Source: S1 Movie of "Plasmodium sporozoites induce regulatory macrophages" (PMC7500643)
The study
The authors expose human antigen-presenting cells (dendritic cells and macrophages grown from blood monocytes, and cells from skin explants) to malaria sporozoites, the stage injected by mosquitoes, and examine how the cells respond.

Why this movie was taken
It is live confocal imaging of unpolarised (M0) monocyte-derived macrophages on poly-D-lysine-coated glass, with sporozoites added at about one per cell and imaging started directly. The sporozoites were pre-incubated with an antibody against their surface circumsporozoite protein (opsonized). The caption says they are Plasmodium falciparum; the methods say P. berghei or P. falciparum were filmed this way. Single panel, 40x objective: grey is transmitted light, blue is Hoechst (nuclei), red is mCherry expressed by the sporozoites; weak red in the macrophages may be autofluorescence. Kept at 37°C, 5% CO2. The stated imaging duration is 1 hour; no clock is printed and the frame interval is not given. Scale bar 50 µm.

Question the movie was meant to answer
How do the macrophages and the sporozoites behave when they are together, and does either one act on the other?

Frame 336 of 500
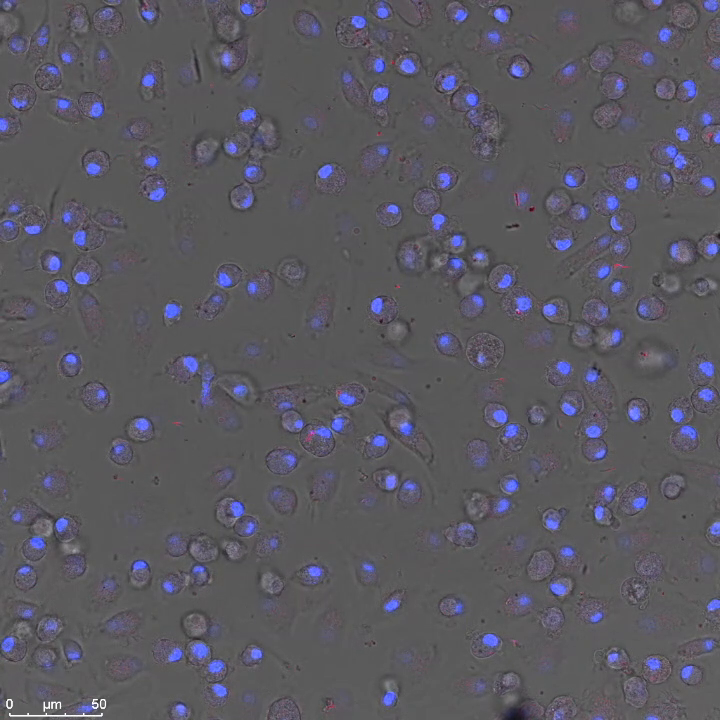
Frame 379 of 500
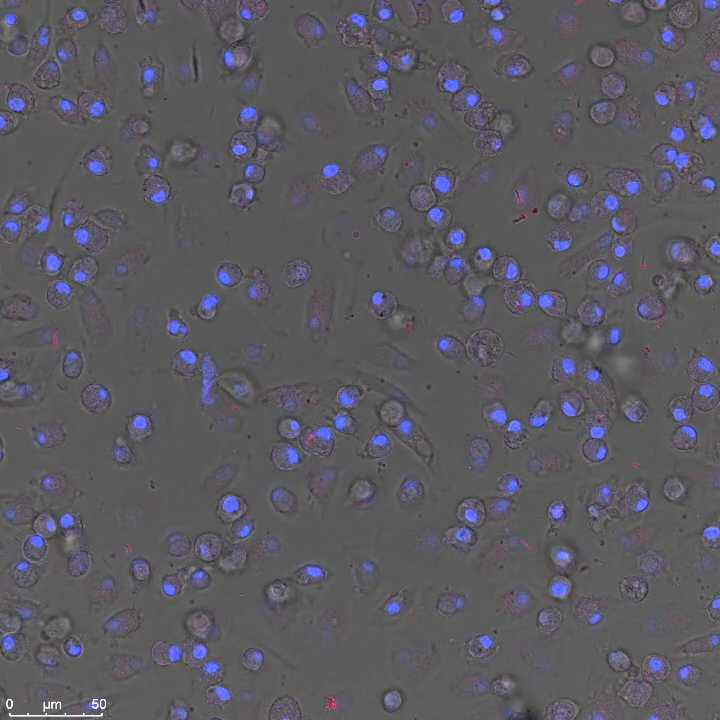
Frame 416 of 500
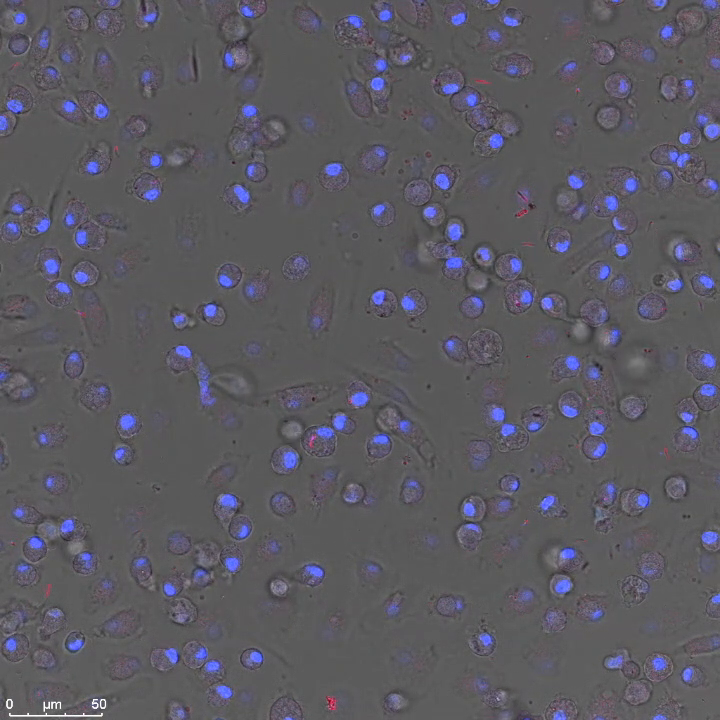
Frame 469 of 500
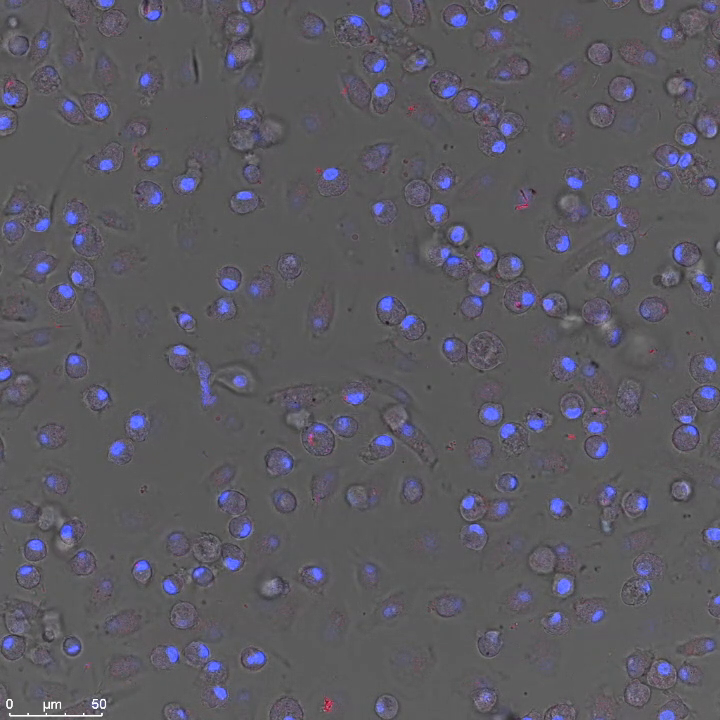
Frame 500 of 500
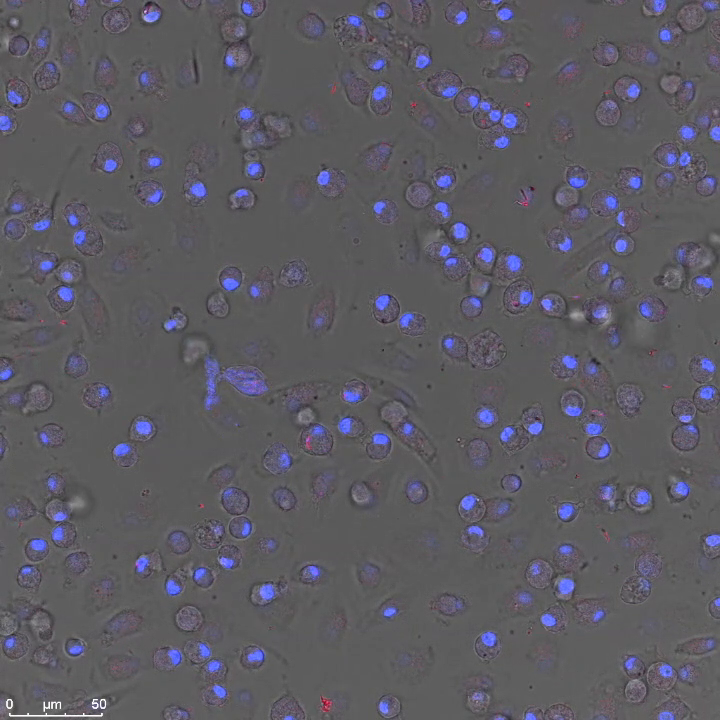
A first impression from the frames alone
A macrophage's nucleus disperses in seconds while it touches older extracellular DNA. Seen: the cell stays beside a Hoechst-positive body that is loose from frame 1 and drawn out to about 30 µm by about frame 217. It has a compact nucleus at frames 469-471. By frame 485 (frames 481-484 in the notes) Hoechst fills a fan-shaped, streaked area that then persists. No sporozoite is visible on it. Established: rupture of the nuclear envelope with chromatin decondensation occurs in lytic death and in extracellular trap formation. Inference: this may be trap-like death, and the older DNA next to it could have promoted it (sensing, or mechanical pulling by a sticky strand on the coated glass). Handling damage or light plus Hoechst are equally plausible, and this is a single event.

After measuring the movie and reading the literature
A macrophage's nucleus bursts beside older loose DNA
In one macrophage that had been attached to loose DNA since the first frame, the compact nucleus broke up within a few frames and its DNA filled the cell; no test available here can show that the older DNA caused it.

The tests that would settle cause are missing: no nuclear-envelope marker, impermeant dye, citrullinated histone, z-stack, DNase or parasite-free well. What follows concerns one cell in one movie.

That macrophage, left of centre, has a round compact nucleus until frame 480. At 481 it blurs, at 482-484 DNA lies in streaks across the cell, and by 490-500 it fills the outline. Its half-maximum area grows 2.4-fold; the largest growth among 55 other nuclei is 1.35-fold. The spread signal stays constant while the neighbouring strand's halves with drifting focus, and the cell's inner texture does not fall.

Some measurements limit this. Edge contrast drops from 8.3 to 6.3 as the nucleus disperses, still above the 3.3-4.9 of plain defocus, so a small focus shift or a change in the membrane accompanies it. Nuclei are clipped at display white, so the total DNA signal cannot be compared before and after. The onset falls on a probable video keyframe, and the cell was out of focus at about 380-465.

The best reading is rupture of the nuclear envelope with chromatin swelling inside the cell. Neutrophils do this within minutes during trap formation, and human macrophages decondense their nuclei before releasing traps. No DNA is seen leaving this cell, so trap-like death, pyroptosis, necrosis and light damage all remain possible.

The causal claim is weak. One of two cells beside the older DNA burst; the other kept a compact nucleus to at least frame 488. Contact lasted about 480 frames first, and Hoechst streaks lay harmlessly on the cell at 100-200. The older body's lengthening is partly a tail coming into focus. In favour, no other burst was found among about 180 nuclei, by a detector that recovers 384 of 567 simulated bursts; about a third could be missed. Weak red over the cell at 494-500 cannot be assigned to a parasite, as these macrophages are autofluorescent.

The dendritic-cell movie has loose DNA strands with cells beside them and no burst seen, but it is not a matched control.

The paper uses this movie for phagocytosis and plots only bulk viability, about 70-76% at 1 h with or without parasites. Background death is therefore the leading trigger. DNA-driven spread of trap release is established, with counts, in neutrophils. What is new is one well-timed nuclear burst in a sporozoite culture; its link to the older DNA is a lead only.

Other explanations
Triggers (for the same event):
1. Older DNA triggered it, by sensing or pulling. FOR: the cell's neck meets the older body from frame 1 on (frames sampled); the only burst found was in 1 of the 2 cells beside it. AGAINST: 1 of 2 is no rate; the other cell kept a compact nucleus to at least 488; contact lasted about 480 frames first; no abrupt pull is seen just before 481; no burst by the S2 strands. Probability 0.08.
2. Background culture death or light plus Hoechst. FOR: the paper's viability plot shows only about 70-76% live macrophages at 1 h with or without parasites (read from the plot); repeated 405 nm excitation. AGAINST: the other nuclei stay compact; no low-light control. Probability 0.5.
3. Sporozoite. FOR: weak or brief red over the cell. AGAINST: none at 466-492; macrophages are strongly autofluorescent in the mCherry channel (S1 Fig). Probability 0.07.
Trigger unknown or mixed: the remainder.
Not a burst:
4. Older DNA sliding over an intact nucleus, or defocus. FOR: streaks on the cell at 100-200; edge gradient falls 8.3 to 6.3. AGAINST: disc lost while inner texture is kept; spread does not follow the strand's focus. Probability 0.08.

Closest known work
Nearest: PMC11962252 (opened, passages). Same: human monocyte-derived macrophages whose nuclei decondense before trap release in live imaging. Differs: LPS plus calcium over hours, citrullinated histone shown, no older DNA or sporozoites. Left as new: only 1 cell showing the nuclear step in a sporozoite culture, while attached to older DNA.
PMC6138659 (opened, passages): neutrophils; lamina tears, chromatin fills the cell within a few minutes.
PMC10980821 (opened, passages): trap-releasing neutrophils induce traps in neighbours, reduced by DNase; a counted, controlled form of the causal idea, in another cell type.
PMC12308322 (opened, passages): LPS-induced traps with nuclear-membrane rupture in RAW264.7 macrophages.
PMC12350110 (abstract only): DNA enters the macrophage cytoplasm through gasdermin D pores.
PMC7449500 (abstract only): infected red cells trigger neutrophil traps.
None of 7 searches returned traps from sporozoite-exposed macrophages.

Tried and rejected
First whole-movie detector missed the known event, so its negative result was discarded; the second was checked on the event and on simulated bursts. Its other 10 hits: focus change, fading, overlap or moving cells. Other large dim Hoechst objects: out-of-focus nuclei. Pre-swelling just before the burst: not found; the target's area was about 160-212 px in focus from frame 1, against a control median of about 135. Left neighbour's area of about 430 px at 181-211: merged with the strand, not used. My earlier statement that the outline stays equally sharp: withdrawn after a check. Repeated frames: none.

